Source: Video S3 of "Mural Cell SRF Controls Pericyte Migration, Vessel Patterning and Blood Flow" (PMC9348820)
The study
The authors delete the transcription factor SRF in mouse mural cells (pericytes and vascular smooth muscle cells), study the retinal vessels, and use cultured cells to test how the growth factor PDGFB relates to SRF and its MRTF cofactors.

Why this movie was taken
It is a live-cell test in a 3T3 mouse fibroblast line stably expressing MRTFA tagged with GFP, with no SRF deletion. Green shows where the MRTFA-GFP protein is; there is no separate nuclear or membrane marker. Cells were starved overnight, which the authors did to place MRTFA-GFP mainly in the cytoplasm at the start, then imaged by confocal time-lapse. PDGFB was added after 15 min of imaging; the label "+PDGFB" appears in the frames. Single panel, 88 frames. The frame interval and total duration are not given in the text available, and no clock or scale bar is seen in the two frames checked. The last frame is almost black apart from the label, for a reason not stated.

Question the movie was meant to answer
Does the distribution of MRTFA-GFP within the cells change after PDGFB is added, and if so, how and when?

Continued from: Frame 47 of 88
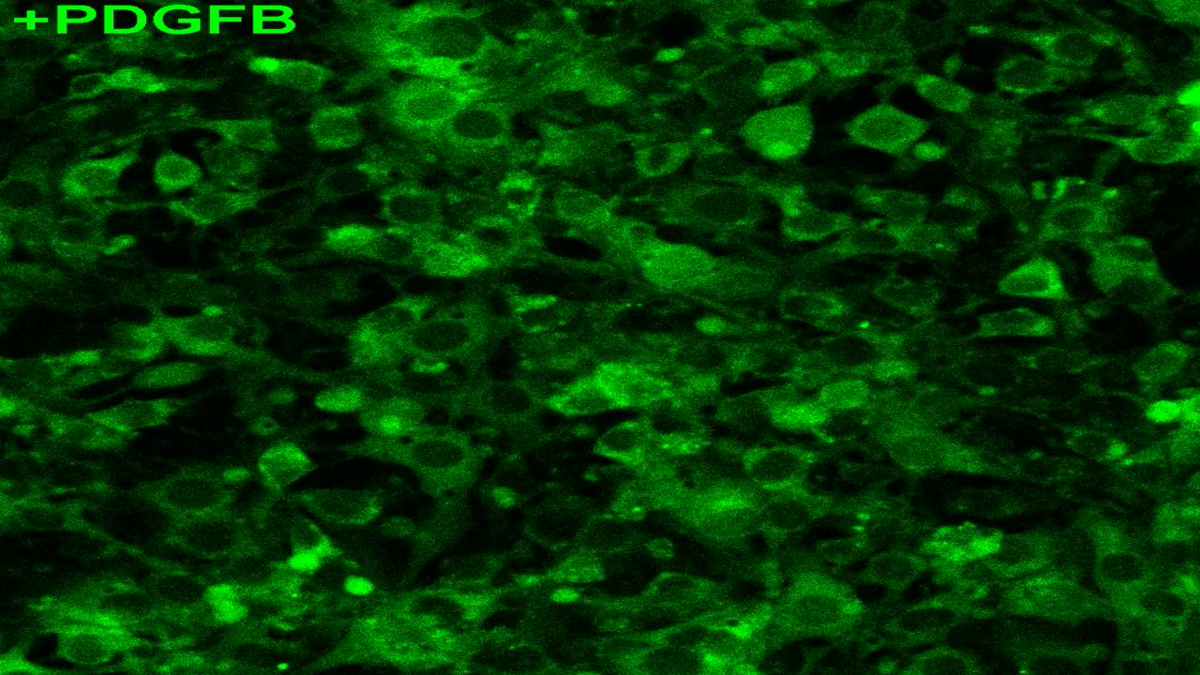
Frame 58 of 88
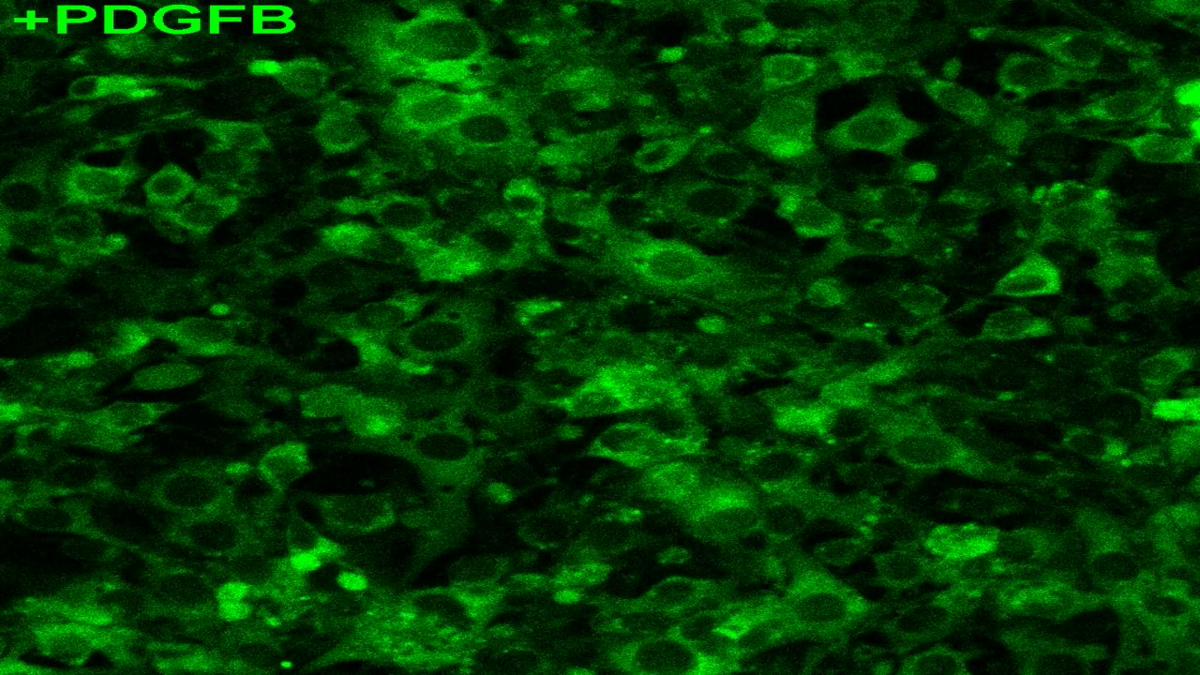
The fibroblasts extend nuclear exclusion of MRTFA to the brightest cells, which were the last to reverse. The central cell, near even at frame 47, shows a faint dark oval by about frame 53 that becomes a clear nucleus inside a brighter rim by frame 58. The upper pair follows, with the right nucleus darkening further and the left only slightly darker than its cytoplasm. A compact cell toward the upper left, a little dimmer inside at first, turns into a distinct ring as its nucleus empties. This deepening is gradual and has no rebound, so G-actin retention and export probably continue to recover.

A spindle-shaped cell at the left still looks evenly filled, so recovery remains incomplete.

Cells also keep remodelling at about the pace seen before PDGFB: a gap opens to the central cell's upper right, while the one around the right upper cell narrows slightly. PDGF promotes fibroblast motility in other work, but no lasting rise in movement is evident here. MRTFA's return to the cytoplasm therefore does not mean that the cytoskeleton is quiet.

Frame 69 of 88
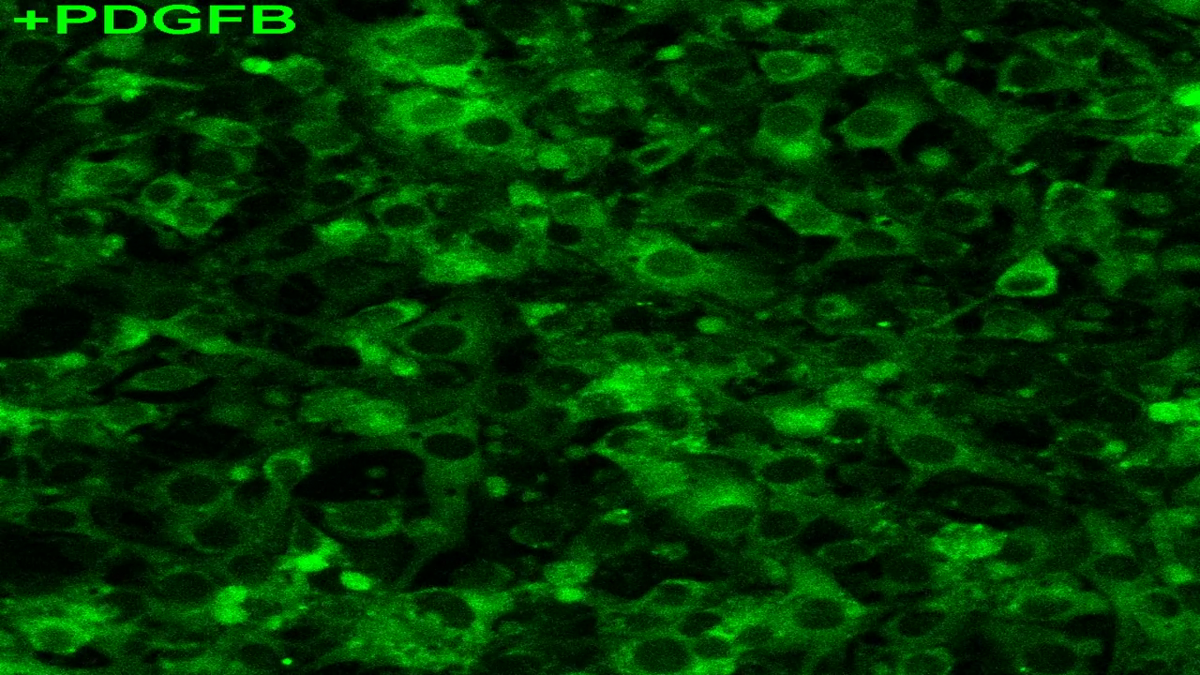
The fibroblasts continue MRTFA's return to the cytoplasm in the last cells. The left cell of the upper pair, only slightly darker inside at frame 58, shows a distinct dark nucleus by about frame 63 and keeps it. The central cell's nucleus also darkens and sharpens. The spindle-shaped cell at the left, filled until about frame 57, dims inside from about frame 60 and is some 15% below its rim by frame 69, so it is a late responder rather than an exception. Most readable cells again show the starved pattern, but the central nucleus still holds more than twice its baseline share relative to its cytoplasm.

At roughly one frame per minute, this is over 50 minutes after PDGFB, with no second import wave. If ligand remains, the pathway has probably adapted. Serum, by contrast, keeps MRTFA nuclear for 6–8 hours in NIH3T3 cells (PMC4963197). Actin is itself an SRF target in other work, so new actin could help sustain retention, but the reversal began too early for that to have started it.

Cells still remodel: the gap around the right upper cell narrows, while the one at the central cell's upper right persists and widens slightly.

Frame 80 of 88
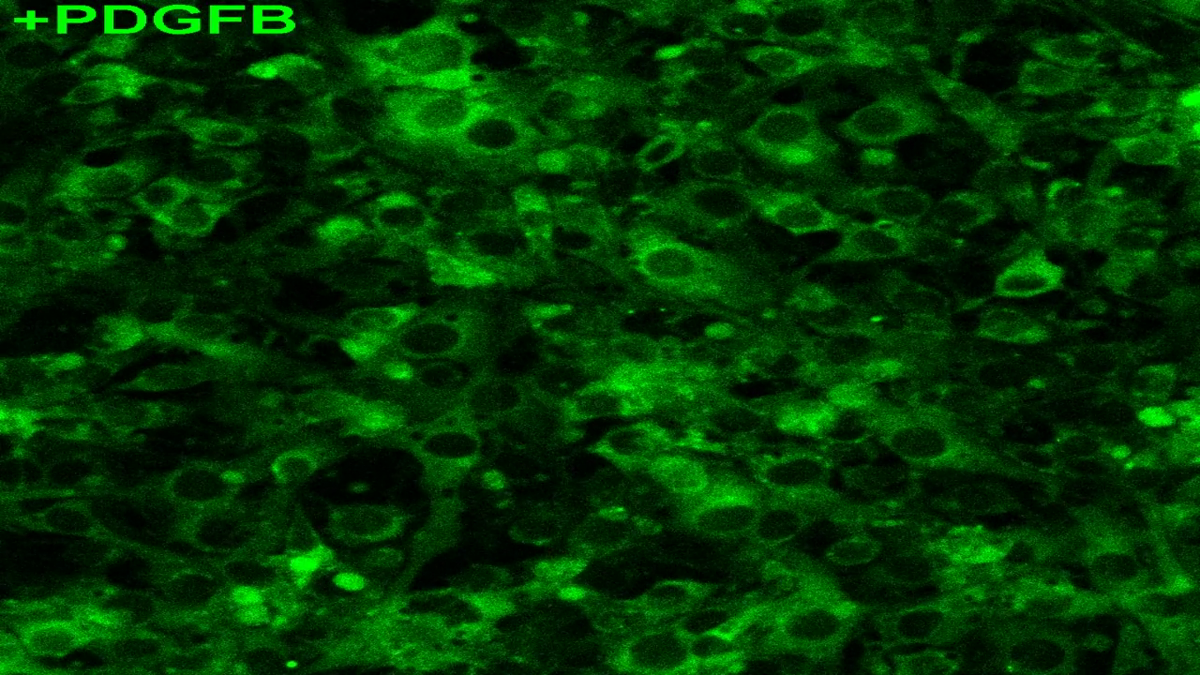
The fibroblasts hold MRTFA in the cytoplasm and show no second wave of nuclear import, roughly 65 minutes after PDGFB if frames are about a minute apart. The central cell and upper pair keep dark nuclei inside brighter rims. The central nucleus has stopped emptying at about twice its baseline share relative to cytoplasm, while the left upper one is still deepening, so import and export are probably settling near a new balance with slightly weaker retention than before PDGFB. A different focal section could also lighten these nuclei. An angular cell to the central cell's upper right gains a clearer dark nucleus, perhaps from late export or a better focal section. The spindle-shaped cell at the left keeps a modestly dim interior, about 20% below its rim.

Remodelling continues at its baseline pace under this steady distribution. The gap beside that angular cell changes shape, and in the large gap at lower left, a cell showing only a crescent of cytoplasm gains a fuller rim around its nucleus. The small ring-shaped cell to the central cell's lower right blurs into an uneven patch after about frame 77. No bright nucleus forms, so a change in height or shape is likelier than re-import.

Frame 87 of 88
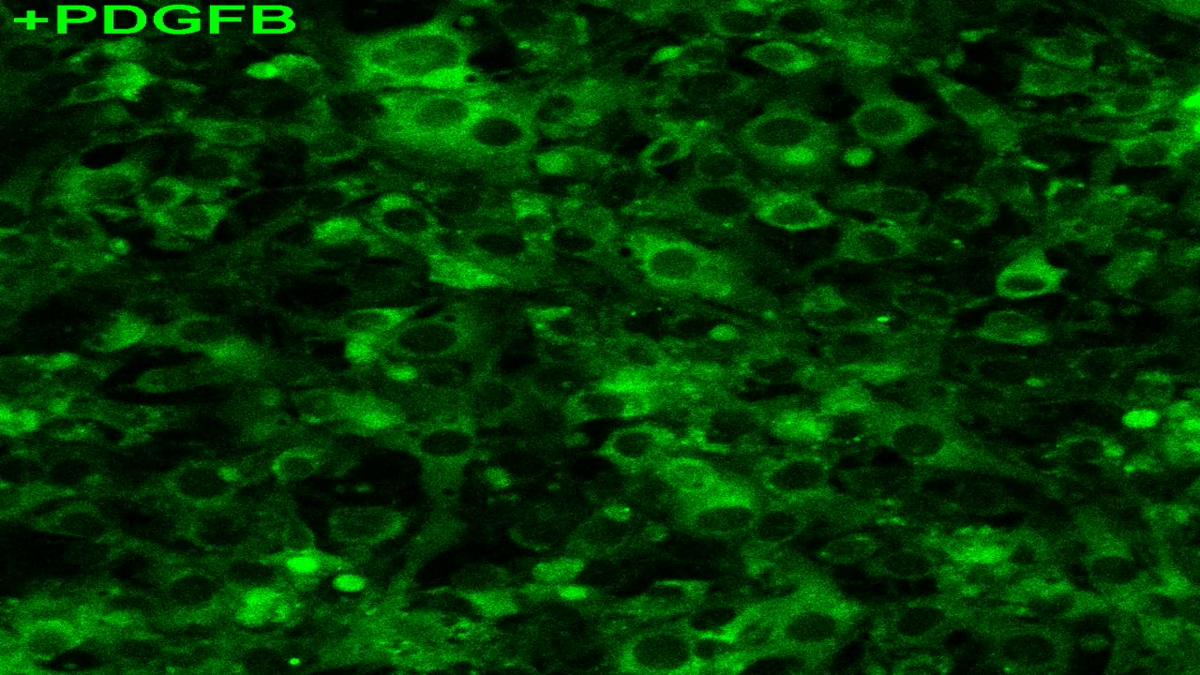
The fibroblasts keep MRTFA mainly cytoplasmic, with no second wave of import about 70 minutes after PDGFB, if frames are roughly a minute apart. The central cell, the upper pair and the brightly rimmed cell toward the right edge hold dark nuclei throughout, and the spindle-shaped cell at the left now shows a dim nuclear oval. A cell below the central cell shows a more complete rim around a dark nucleus by frame 85, probably from cell shape or focus more than late export. Recovery is not complete in the brightest cells: in the central cell and upper pair, nuclei remain about 60% as bright as their surroundings against about 30% at baseline, whereas dimmer neighbours are back near a third. Slightly less G-actin per MRTFA, or a changed focal section, could explain this.

Overall, MRTFA entered nuclei within minutes of PDGFB, peaked near frames 21–23, then left over some forty frames, last from the brightest cells. A transient pulse could still start SRF transcription, but that is not measured here. Without a vehicle control, the movie alone cannot exclude a contribution from the mechanical disturbance of adding the ligand; stretching myoblasts also sends MRTFA into nuclei transiently within minutes (PMC6438519).

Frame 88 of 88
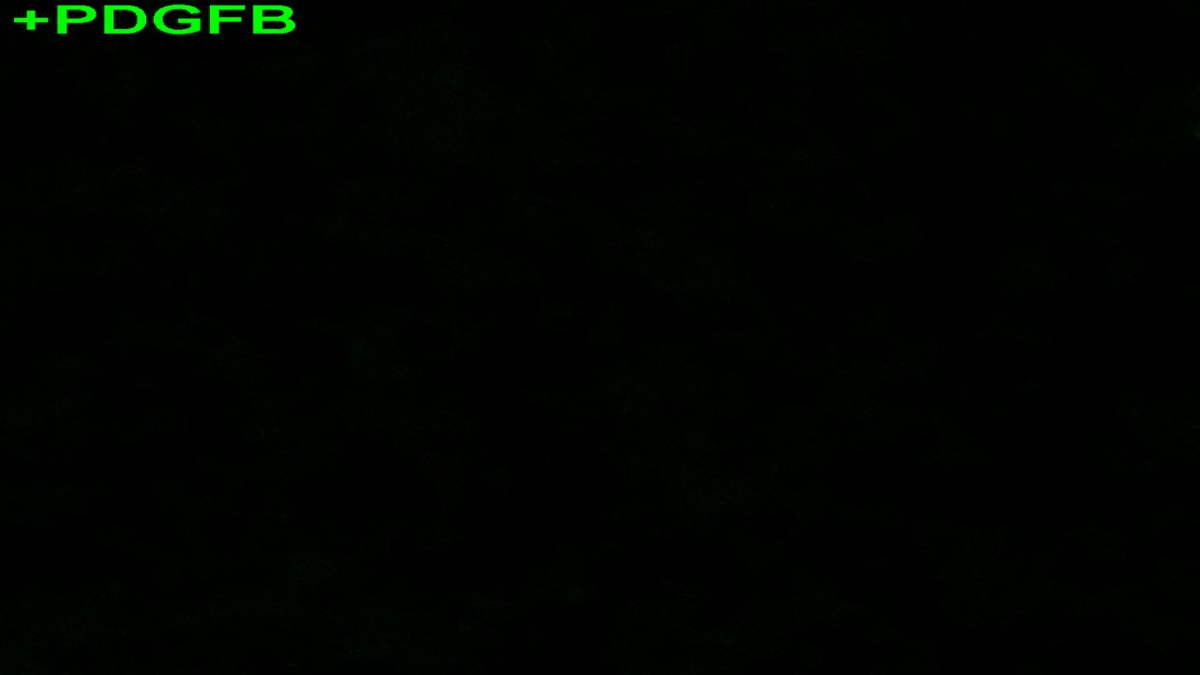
The fibroblasts' MRTFA distribution cannot be read at this last time point, so frame 87, with MRTFA mainly cytoplasmic and most readable nuclei dark, is the final evidence for the state of the system. MRTFA-GFP signal disappears from nuclei and cytoplasm of every cell at once, within a single frame. Export or import would move the protein between compartments rather than remove it from both, and degradation, gradual bleaching or cell death should not strike bright and dim cells in the same step. Brightening the frame recovers only faint, blocky patches, with no nuclear outlines to compare against cytoplasm.

The blackout is therefore almost certainly from acquisition or video processing, perhaps an empty final frame, though the cause is not stated. It neither adds a late response to PDGFB nor weakens the earlier sequence of rapid nuclear entry, slower return and sustained cytoplasmic retention.

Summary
These fibroblasts shuttle MRTFA between cytoplasm and nucleus. In other work, G-actin binding retains MRTFA outside the nucleus, and actin assembly releases it to activate SRF. Through frame 15 (the starved baseline), readable cells kept dark nuclei inside brighter cytoplasm. The PDGFB label appears at frame 16; if this marks the addition at 15 min, frames are roughly one minute apart.

By frame 18, about 2 min later, 28 of 31 nuclei followed were brighter than their cytoplasm, which dimmed; the nuclear excess peaked near frames 21–23. From about frame 23, MRTFA returned to the cytoplasm unevenly. Some nuclei passed equality and became dark by frames 32–39, whereas the brightest cells and a spindle-shaped cell did so only by frames 58–69. Exclusion then held through frame 87 with no second import wave, but the brightest nuclei kept about twice their baseline share.

A brief actin-assembly pulse followed by G-actin recovery would explain this, but actin and its regulators were not imaged. Rho is the route for serum (PMC4963197), yet PDGF lowers RhoA and raises Rac1 in other fibroblasts (PMC4766498). Frame 88 is blacked out and uninformative.

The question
Yes: after PDGFB addition, MRTFA-GFP moves rapidly but transiently from cytoplasm to nucleus. The movie answers how and when clearly, in relative terms. Frames 1–15 show cytoplasmic retention, 16–18 the switch, 21–23 the approximate peak, 23–69 the staggered return, and 69–87 sustained exclusion. Reciprocal nuclear and cytoplasmic changes within the same cells argue against synthesis, bleaching or focus alone.

Cause is answered only partly. The timing fits PDGFB, but the field and loose cells also shift when it is added, and there is no vehicle control. Stretch alone gives rapid, transient nuclear MRTFA in myoblasts (PMC6438519), so disturbance could contribute. Minutes are inferred, saturation obscures peak size, and at least one cell toward the right edge never fills its nucleus. SRF dependence and transcription were not tested.

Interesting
1. The brightest cells reverse last (frames 32–69) and least completely: by frame 87, the central and upper-pair nuclei are about 60% as bright as their surroundings, against 30% at baseline, while a dimmer neighbour is back to a third. Extra MRTFA may exceed the available G-actin; in myoblasts, higher MRTFA-GFP expression raises its nuclear share (PMC6438519). Confidence is moderate, because saturation hides early loss and the focal section may differ. Unsaturated imaging of cells sorted by expression, with endogenously tagged MRTFA, would test this.

2. Nuclei cross from depleted to enriched within about two frames and peak within about seven, but exit spans over forty across the layer and differs between neighbours. Serum instead holds MRTFA in NIH3T3 nuclei for 6–8 hours (PMC4963197). Cells may share a trigger yet vary in signal decay or G-actin recovery. I am confident of the asymmetry, not its cause. Imaging Rho, Rac, ERK and actin reporters alongside MRTFA, then adding fresh PDGFB after recovery, could separate ligand depletion from adaptation.

3. Cells look more angular and separated after PDGFB: dark area roughly doubles, from 9% at baseline to 19% at frame 32, and is still 13% at frame 87. Emptied cytoplasm explains part, but gaps around the right upper cell persist after its cytoplasm refills, so cells may retract. Movement later returns to its baseline pace and is not tied to nuclear MRTFA. Confidence is low, since the field shifted at addition. Membrane labelling and traction measurements, with vehicle, ROCK-inhibitor and Rac-inhibitor controls, would test this.

